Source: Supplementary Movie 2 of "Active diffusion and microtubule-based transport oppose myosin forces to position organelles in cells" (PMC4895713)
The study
The authors use live imaging, cytoskeletal drugs, mutants and mathematical modelling to ask how peroxisomes and lipid droplets are positioned in the long hyphal cells of the fungus Ustilago maydis, with comparison to mammalian COS-7 cells.

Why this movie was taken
It lets peroxisomes and microtubules be watched together in a living hypha. The label reads GFP-Tub1 (tubulin, marking microtubules) and GFP-SKL (a peroxisome marker), which matches strain AB33GTub1GSKL; no drug treatment is indicated. Both markers are GFP in a single grey channel, so they are told apart by shape: microtubules are lines, peroxisomes are spots. Contrast appears inverted, so dark means fluorescent. One panel shows part of a hypha running diagonally; the direction of the growing tip is not marked. A red circle in the first frame marks one spot. The printed clock runs from 00.000 to 16.212, apparently seconds. Scale bar 3, presumably µm.

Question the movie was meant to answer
How do peroxisomes behave over time, and how do their positions and any movements relate to the microtubules?

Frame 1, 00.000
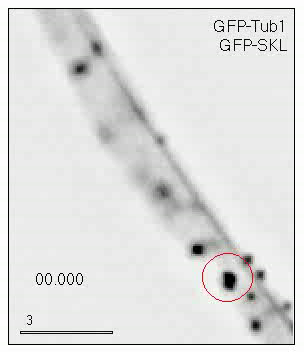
This is a stretch of a *Ustilago maydis* hypha, a long, narrow cell whose organelles must be spread over distances that diffusion covers slowly. GFP-Tub1 marks its microtubules, and GFP-SKL is imported into peroxisomes, which handle fatty-acid oxidation and peroxide. In earlier work on this fungus, kinesin-3 and dynein carry early endosomes both ways along microtubules, and peroxisomes can hitchhike on them. Such rides are usually intermittent, and between them peroxisomes jiggle in the cytoplasm, with actin-based forces also possible. The movie tests when a peroxisome engages a track and what it does off one.

At the start, one long microtubule, or more probably a bundle, follows one side of the hypha. About a dozen peroxisomes are scattered unevenly, with a loose group around the circled one. Several small peroxisomes lie on or against the track, while others sit across the cytoplasm near the opposite side. The circled peroxisome is the largest and brightest, perhaps two touching organelles, and lies roughly 0.8 µm from the visible track. It therefore seems unattached, although a single faint or out-of-focus microtubule could be missed. Proximity in one frame does not prove binding, and nothing yet shows which peroxisomes are moving.

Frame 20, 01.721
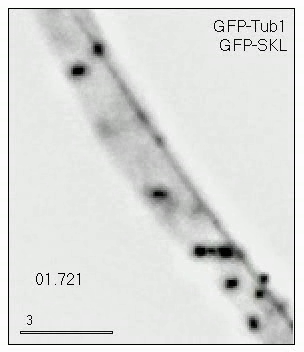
The circled body resolves into two peroxisomes, and one of them makes a short directed run while its partner barely shifts. It becomes two-lobed by about 0.5 s, as one part edges toward the track. That part then pulls away up the hypha, covering roughly 0.75 µm in 0.55 s (about 1.4 µm/s), nearly parallel to the track and about 0.3 µm to its inner side, and stops by about 1.2 s. This speed and straightness fit motor-driven motion, possibly by hitchhiking on an early endosome, which is unlabelled here. Two touching organelles seem likelier than a peroxisome dividing, though fission is not excluded. The peroxisome may be trailing a carrier on the visible track, or an unseen microtubule beside it may carry it; either weakens my suggestion that the circled body was unattached.

After it stops, a thin, beaded link joins it to a different peroxisome across the hypha, not to its former partner. A faint smear already lay beside that peroxisome before the runner arrived, so a small, dim peroxisome caught between them is a good candidate; a membrane tubule or a crossing microtubule is also possible. The other peroxisomes only jiggle by a few tenths of a micrometre, even those beside the track, so proximity alone does not produce transport.

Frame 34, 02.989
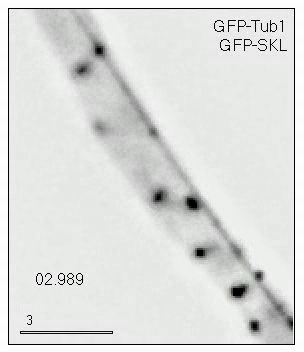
The peroxisome that had paused beside the track resumes its run, now travelling alongside the microtubule, still about 0.3 µm from it, while its former partner stays behind. It covers about 2.1 µm in 1.3 s, at roughly 1 µm/s at first and near 2.4 µm/s after about 2.5 s. Sustained, one-way motion along the track is strong evidence for microtubule-based motor transport. Hitchhiking would fit, but without an endosome marker or known microtubule polarity, neither the carrier nor the motor can be named.

The thin link to the peroxisome across the hypha tilts with the departing organelle, then breaks by about 2.2 s and leaves a stub on that stationary neighbour, which fades. The tilting makes a fixed crossing microtubule less likely and favours a membrane tether or a small peroxisome briefly stretched between the two. Because the link never joined the two halves of the circled body, it is no evidence that they divided.

Nearer the lower end, a small peroxisome leaves the track after about 2.5 s and moves about 0.5 µm inward against the runner's former partner, which shows contact, not fusion. Most others only jiggle, including the bright one beside the track near the upper end.

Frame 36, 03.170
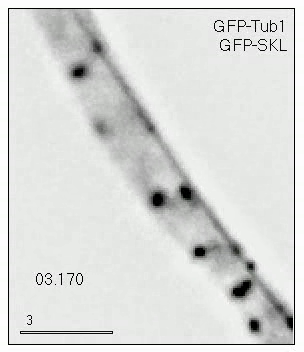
The travelling peroxisome keeps going without a pause, moving about 0.45 µm farther along the microtubule toward the upper end in 0.18 s, so it holds roughly 2.4 µm/s. It draws level with a peroxisome about 1.1 µm away across the hypha, which barely shifts. That argues against bulk cytoplasmic flow and for a motor pulling on individual cargo.

A second, smaller peroxisome farther down the track now moves the same way at a similar speed. Its two successive steps of about 0.2 µm point in one direction, unlike the surrounding jiggle, so this is probably the start of a ride, though still a short one. The same kind of carrier could move both, but a shared direction does not identify the motor.

The touching pair near the lower end, the runner's former partner and the small peroxisome against it, stretches slightly toward the track, perhaps under a weak pull. The stub beside the neighbour that the link had reached persists faintly.

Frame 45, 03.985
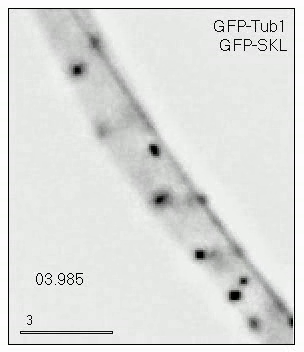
Two peroxisomes are now being carried along the same stretch of microtubule in the same direction, which confirms that the second one had started a ride. The first covers another 1.9 µm in 0.8 s, averaging about 2.4 µm/s with some variation. The smaller follower moves faster, at roughly 3.5 µm/s, and gains on it, so each probably has its own carrier; bulk flow or sliding of the microtubule would not explain this well. The follower passes a faint spot that stays at the track, so neighbouring organelles do not block transport. It ends dim, level with the large stationary peroxisome, probably because it is leaving focus.

The first peroxisome still runs about 0.3 µm inside the visible microtubule, perhaps on a linker or a fainter track.

Near the lower end, the touching pair separates by 3.44 s and stays about 0.5 µm apart, supporting transient contact over fusion. The larger of the pair is the runner's former partner, and it hardly moves, so engagement remains selective. The peroxisome across the hypha keeps its faint stub.

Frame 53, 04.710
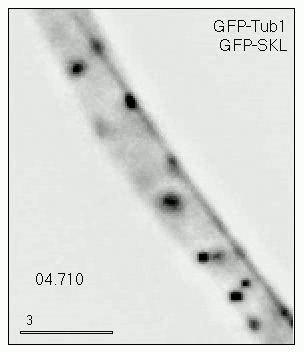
The first peroxisome stays on its carrier, covering about 1.9 µm toward the upper end at a fairly steady 2 to 3 µm/s. It converges on the visible microtubule and ends on it, so its earlier inward offset may reflect a flexible linkage or a neighbouring filament joining the bundle. Its speed and persistence still fit a motor-driven ride.

Behind it, a dimmer peroxisome travels about 1.7 µm the same way, but irregularly: over 3 µm/s at first, near 1 µm/s between about 4.26 and 4.6 s, then faster again. It is probably the follower, still traceable though out of focus, although a faint spot that had waited near the track is not fully excluded. Either way, the two now behave independently, as expected of separate carriers.

The large peroxisome they passed shifts about 0.35 µm toward the track without joining it, consistent with a brief tug or random motion. Lower down, the stub beside the peroxisome that the link had reached sharpens into a spot, so it could be a small separate peroxisome. Most others only jiggle.

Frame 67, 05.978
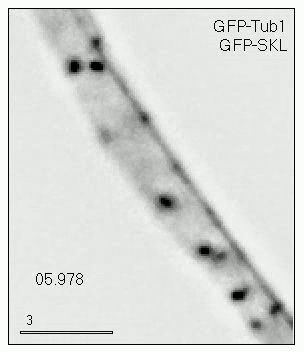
The first peroxisome ends its long ride while the follower catches it and probably overtakes it, so transport here is fast but intermittent, and a stalled cargo does not block the track. The leader slows from about 2.6 to 1.7 µm/s and is nearly still from about 5.4 s, after roughly 8 µm along the track. It stops beside a fainter peroxisome already at the microtubule. Its carrier may have stalled, or the peroxisome may have detached; neither is visible.

The follower runs without pausing at about 3.5 to 4.5 µm/s, reaches the leader by 5.7 s and overlaps it at 5.8 s. By 5.9 s a small, sharp body emerges on the far side and moves on another 0.25 µm. This is most likely the follower passing the leader, although the resident body starting to move could look similar. Two faint spots remain on the track behind it, so the waiting spots were probably residents and not the traveller.

Near the lower end, the separated pair touches again by about 5.1 s, supporting repeated contact between unanchored peroxisomes.

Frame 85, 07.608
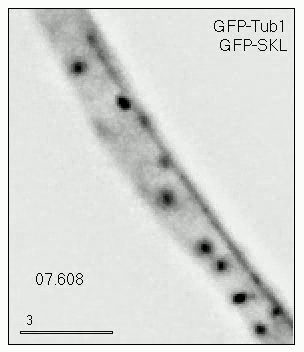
Transport now shows a second direction: the bright peroxisome that ended the long ride travels back toward the lower end. It is most likely the leader, because it matches the leader's brightness and is clearly brighter than the follower; the small body that emerged beyond it meanwhile moves on up the track and leaves view by about 6.4 s. The two probably had separate carriers, since they part in opposite directions. The leader first slips about 0.2 µm inward and briefly touches the peroxisome across the hypha. It then backtracks irregularly at roughly 1 µm/s, slightly inside the microtubule, before covering about 0.75 µm in the last 0.27 s (near 2.8 µm/s) and ending beside the track. The slow phase could be loose tethering or passive drift, while the fast step suggests renewed motor engagement. Opposing motors on one carrier, a new carrier, or antiparallel microtubules in the bundle could each explain the reversal.

Its contact partner stays put, so touching does not make them travel together. In the lower half, the small body beside a large peroxisome, probably the earlier stub, separates after about 7.1 s to roughly 0.8 µm, favouring a distinct peroxisome. The others mostly jiggle.

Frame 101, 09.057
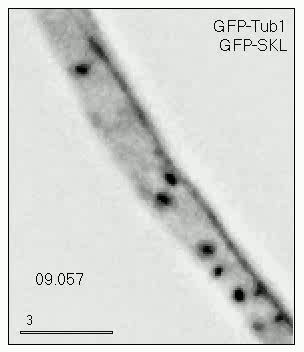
The reversed peroxisome has re-engaged transport, making a directed run back toward the lower end that confirms bidirectional traffic in this stretch of hypha. It covers about 2.7 µm beside the microtubule in the first second at a fairly steady 2.5 to 3 µm/s, so drift no longer explains the return. It almost stalls from about 8.5 to 8.8 s, then advances another 0.45 µm. It ends about 0.8 µm from the large peroxisome across the hypha, which barely shifts. From about 7.8 s that neighbour shows a faint extension toward the cell edge, either a short tubule or a small organelle beside it.

During the stall the microtubule bows slightly and appears kinked beside the cargo. The moving peroxisome or its carrier may be tugging on a flexible filament or passing between overlapping filaments; a focus change could contribute. The faint track-side spots become obscured as it passes, so whether any was picked up is unclear.

Near the lower end, a small body beside a large peroxisome shifts about 0.3 µm to the track and grows more distinct, but does not yet run along it. The remaining peroxisomes mostly jiggle.

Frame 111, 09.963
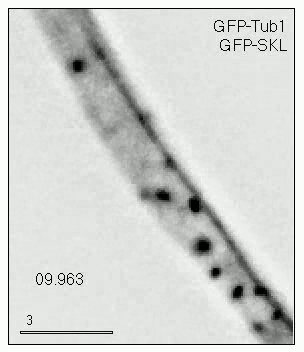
The reversed peroxisome leaves its stall and advances another 1.3 µm toward the lower end, so the return is a stop-and-go run, not one continuous ride. It creeps at first, reaches roughly 1.8 µm/s between about 9.2 and 9.8 s, then slows to about 1.2 µm/s while still touching the microtubule. That rhythm suits a carrier whose motors meet changing resistance or opposition, though detachment and rebinding could look similar.

As it moves on, the kink beside it straightens. This favours a local strain on a flexible microtubule during the stall, but filaments shifting in focus remain possible. Two faint spots now show on the track behind it; they are probably the earlier residents uncovered, although material dropped on the way is not excluded.

The large peroxisome it passes stays in place, and its faint extension toward the cell edge becomes distinct again, either a short tubule or a small neighbour coming into focus. The peroxisome against the track near the lower end grows more distinct but does not run, so contact with the microtubule still does not ensure transport.

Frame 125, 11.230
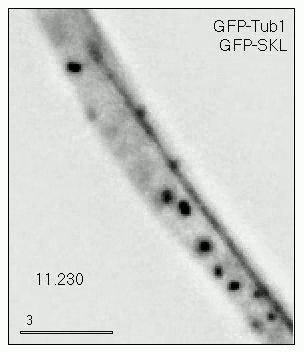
The reversed peroxisome ends its return ride by coming off the visible microtubule, so it passes from transport to near rest in the cytoplasm. It gains only about 0.2 µm more along the track by 10.14 s, shifts about 0.25 µm inward by 10.42 s, then barely moves, leaving a clear gap from the track. Detachment from the track or its carrier seems likely, but a flexible tether or unseen filament remains possible. It now sits about 0.7 µm from a neighbour without being pulled back, mainly through its own displacement. The neighbour's faint extension largely fades, which does not settle whether it was a tubule or another organelle.

Farther up the track, a faint spot creeps about 0.6 µm toward the upper end until 10.78 s, then returns about 0.4 µm. Weak, alternating motor pulls could do this, as could tethered drift. Near the lower end, one track-side peroxisome moves about 0.2 µm inward and another dims, perhaps by defocus; neither starts a run.

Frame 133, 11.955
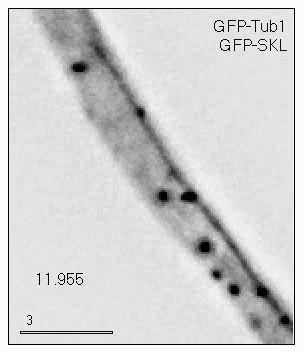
The peroxisome that came off the track returns to it, so its detachment was brief and re-engagement follows within about two seconds. It sits almost still, nearly touching its neighbour by 11.50 s. It then turns its long axis toward the microtubule and moves about 0.4 µm across the hypha, mostly after 11.59 s, at roughly 1 µm/s. It ends elongated, with one end on the track, as if pulled from that side. A motor or carrier capturing it is probable, and a flexible tether reeling it in is possible; two overlapping bodies could also give the long shape. The neighbour stays behind, so their contact was not a lasting link.

Near the lower end, a small peroxisome also moves about 0.45 µm to the track, with its quickest step between 11.32 and 11.50 s, and another becomes more distinct on it. None has yet begun a long run, so track contact may precede transport without guaranteeing it. The remaining peroxisomes mostly jiggle.

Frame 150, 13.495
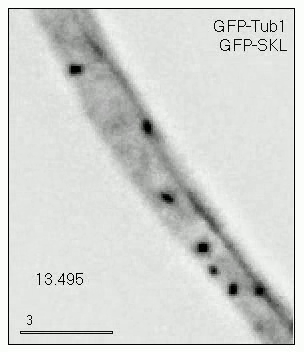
The peroxisome recaptured by the microtubule now runs back toward the upper end, its second reversal, so a single peroxisome can be carried both ways with a brief pause between rides. It slides fully onto the track by 12.23 s, then runs on, covering about 2.9 µm in total at an average near 1.9 µm/s, reaching about 3 µm/s and slowing briefly near 13.0 s. This supports recapture by a motor or carrier at the last step. Opposing motors on one carrier, or a new carrier, could both explain the turn.

The neighbour stays behind, although a thin link joins it to the departing peroxisome or track at about 12.3 to 12.5 s. As the cargo moves off, a dark knot stays on the microtubule where the link met it. From about 12.9 s the knot sharpens into a spot, slides a few tenths of a micrometre toward the lower end and fades into the track. A small, dim peroxisome is therefore a good candidate for part of the link, though a membrane tether or a faint crossing filament remains possible. Above the knot the track looks fainter by the end, which could mark a filament end in the bundle or a bend out of focus.

Near the lower end, one track-side peroxisome disappears at the edge of view, perhaps by transport or defocus. The others jiggle.

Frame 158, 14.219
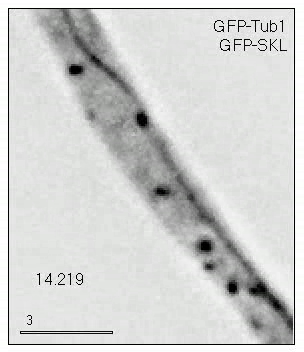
The peroxisome that was running toward the upper end has almost lost its drive, so this ride also fades: it creeps about 0.3 µm in 0.72 s, roughly 0.4 µm/s, while still touching the track. A peroxisome off the track, near the opposite edge, shifts by a similar amount in the same direction, so local drift could account for the creep without active motors. The large peroxisome below it and the one near the upper end hardly move, which argues against flow along the whole hypha.

Beyond the stalled cargo, the microtubule swings about 0.3 µm inward and forms a clear bend from about 13.95 s. Motor forces probably buckle or pull this flexible filament, though another filament could be entering focus. Its reappearance makes a filament end less likely as the reason for the earlier fading.

Near the lower end, the track-side peroxisome becomes elongated, then two-lobed, and another dark spot appears farther down the track. These may be a stretched organelle and an arriving neighbour; neither yet shows a clear run.

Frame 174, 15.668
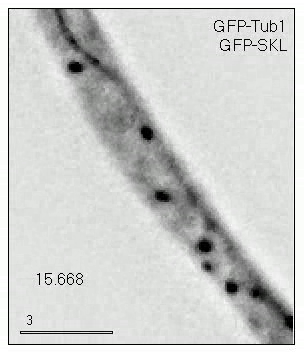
The peroxisome that stalled on its way to the upper end stays without net drive, pauses, then slips back toward the lower end. It is almost still until about 14.94 s, then backs up by roughly 0.45 µm, with its quickest part (about 0.8 µm/s) after 15.40 s. This is slower than its rides, so it could be loose tethering, drift, or the first pull of a third reversal. The off-track peroxisome farther down also shifts about 0.15 µm the same way, so local drift still contributes plausibly, while the large one below stays put.

Beyond the cargo, the microtubule bends farther across the hypha and comes close to the upper peroxisome, which hardly moves. A track can thus approach a peroxisome without capturing it at once.

Near the lower end, the two-lobed body becomes one spot by 14.67 s, by overlap or departure of a part. A faint link briefly joins it to its neighbour around 15 s, and another dark body, probably a peroxisome, appears on the track at the edge of view after 15.4 s.

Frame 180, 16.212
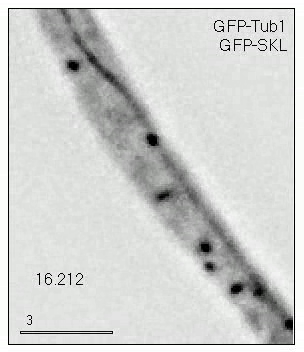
The stalled peroxisome keeps slipping toward the lower end, but no fast third ride begins before the movie ends. It moves about 0.3 µm in 0.54 s, roughly 0.5 µm/s, and ends against the microtubule. The off-track peroxisome farther down no longer shifts with it, which weakens my local-drift explanation and leaves tethering or weak motor pulling more likely. That off-track organelle instead becomes slender and tilts one end toward the track. This may be an early pull, as before the earlier recapture, but rotation or defocus could look similar.

Beyond the cargo, the microtubule's bend relaxes and the filament can be traced closer to the cargo, consistent with a flexible track releasing strain, though focus may contribute. The upper peroxisome remains uncaptured.

Near the lower end, one peroxisome moves about 0.15 µm toward its track-side neighbour without joining it. Overall, this movie shows rare, fast, reversible rides along microtubules, separated by pauses, while most peroxisomes only jiggle, even beside a track.

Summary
Peroxisomes in this *U. maydis* hypha are mostly unanchored and jiggle in the cytoplasm, while a few make fast, intermittent rides along a microtubule or bundle. At 0.5–1.2 s, one of two touching peroxisomes in the circle pulls away and comes to lie about 0.3 µm from the track. From about 1.7 to 5.4 s it travels roughly 8 µm along it, mostly at 2–3 µm/s, and a second, smaller and faster peroxisome follows from about 3 s. The leader stops near the upper end; the follower reaches it at about 5.7 s, probably overtakes it and leaves view. The bright peroxisome that then returns, between about 6 and 10 s, is most likely the leader. It leaves the track near 10.4 s, is back on it by 11.96 s, runs toward the upper end again until about 13.5 s, then stalls and slips back slowly.

Motors probably drive these rides. Earlier work in this fungus found that peroxisomes bind transiently to early endosomes moved by kinesin-3 and dynein [PMC5176036], so hitchhiking is plausible, but no carrier is labelled here. Such rides could mix and spread peroxisomes along the hypha.

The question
The movie answers the question partly. It clearly shows two behaviours: small undirected motion in most peroxisomes, and rare, fast, reversible runs closely following a microtubule. The shift of a bright peroxisome up the track between 00.000 and 03.985 shows the outward ride; 09.057 shows the return, 11.955 the recapture, and 16.212 the stalled end of the last run. Many peroxisomes stay off the visible track, and some beside it do not run, so nearness is not enough for transport. Without drugs, mutants or an endosome marker, this movie cannot prove microtubule dependence, name the motor, or explain how the jiggling arises and overall distribution is maintained. A companion inhibitor movie bears on the jiggle: peroxisomes are almost motionless with CCCP, which lowers ATP, but still move without drug, so the jiggle appears to need cellular energy.

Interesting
1. A thin link joins the runner to a different peroxisome across the hypha at about 1.2–2.1 s, then breaks; what remains beside that neighbour later resolves into a spot that moves away from it. A small, dim peroxisome between the two is the likeliest reading, but a membrane tether is possible. The link never joined the two halves of the circled body, so it says nothing about fission. Confidence is moderate. Image a peroxisomal membrane marker with tubulin in another colour.

2. Peroxisomes shift across the hypha toward the track before a ride (about 0.4 µm by 0.6 s, and about 0.4 µm before 11.955). This could be capture through a flexible linker or an unseen crossing microtubule. The motion is clear, its cause uncertain. Label early endosomes and image quickly in 3D, with and without microtubule disruption.

3. The microtubule kinks beside a stalled peroxisome (8.5–8.8 s) and straightens afterward; a larger bend forms beyond the cargo from 13.95 s and is still partly visible at 16.212. Motors may strain the filament, but focus or overlapping filaments could contribute. A companion movie with the same markers shows microtubules bowing within seconds, which supports real bending without naming its cause. Confidence in motor strain is low. Correlate bending with cargo in kinesin-3 and dynein mutants.

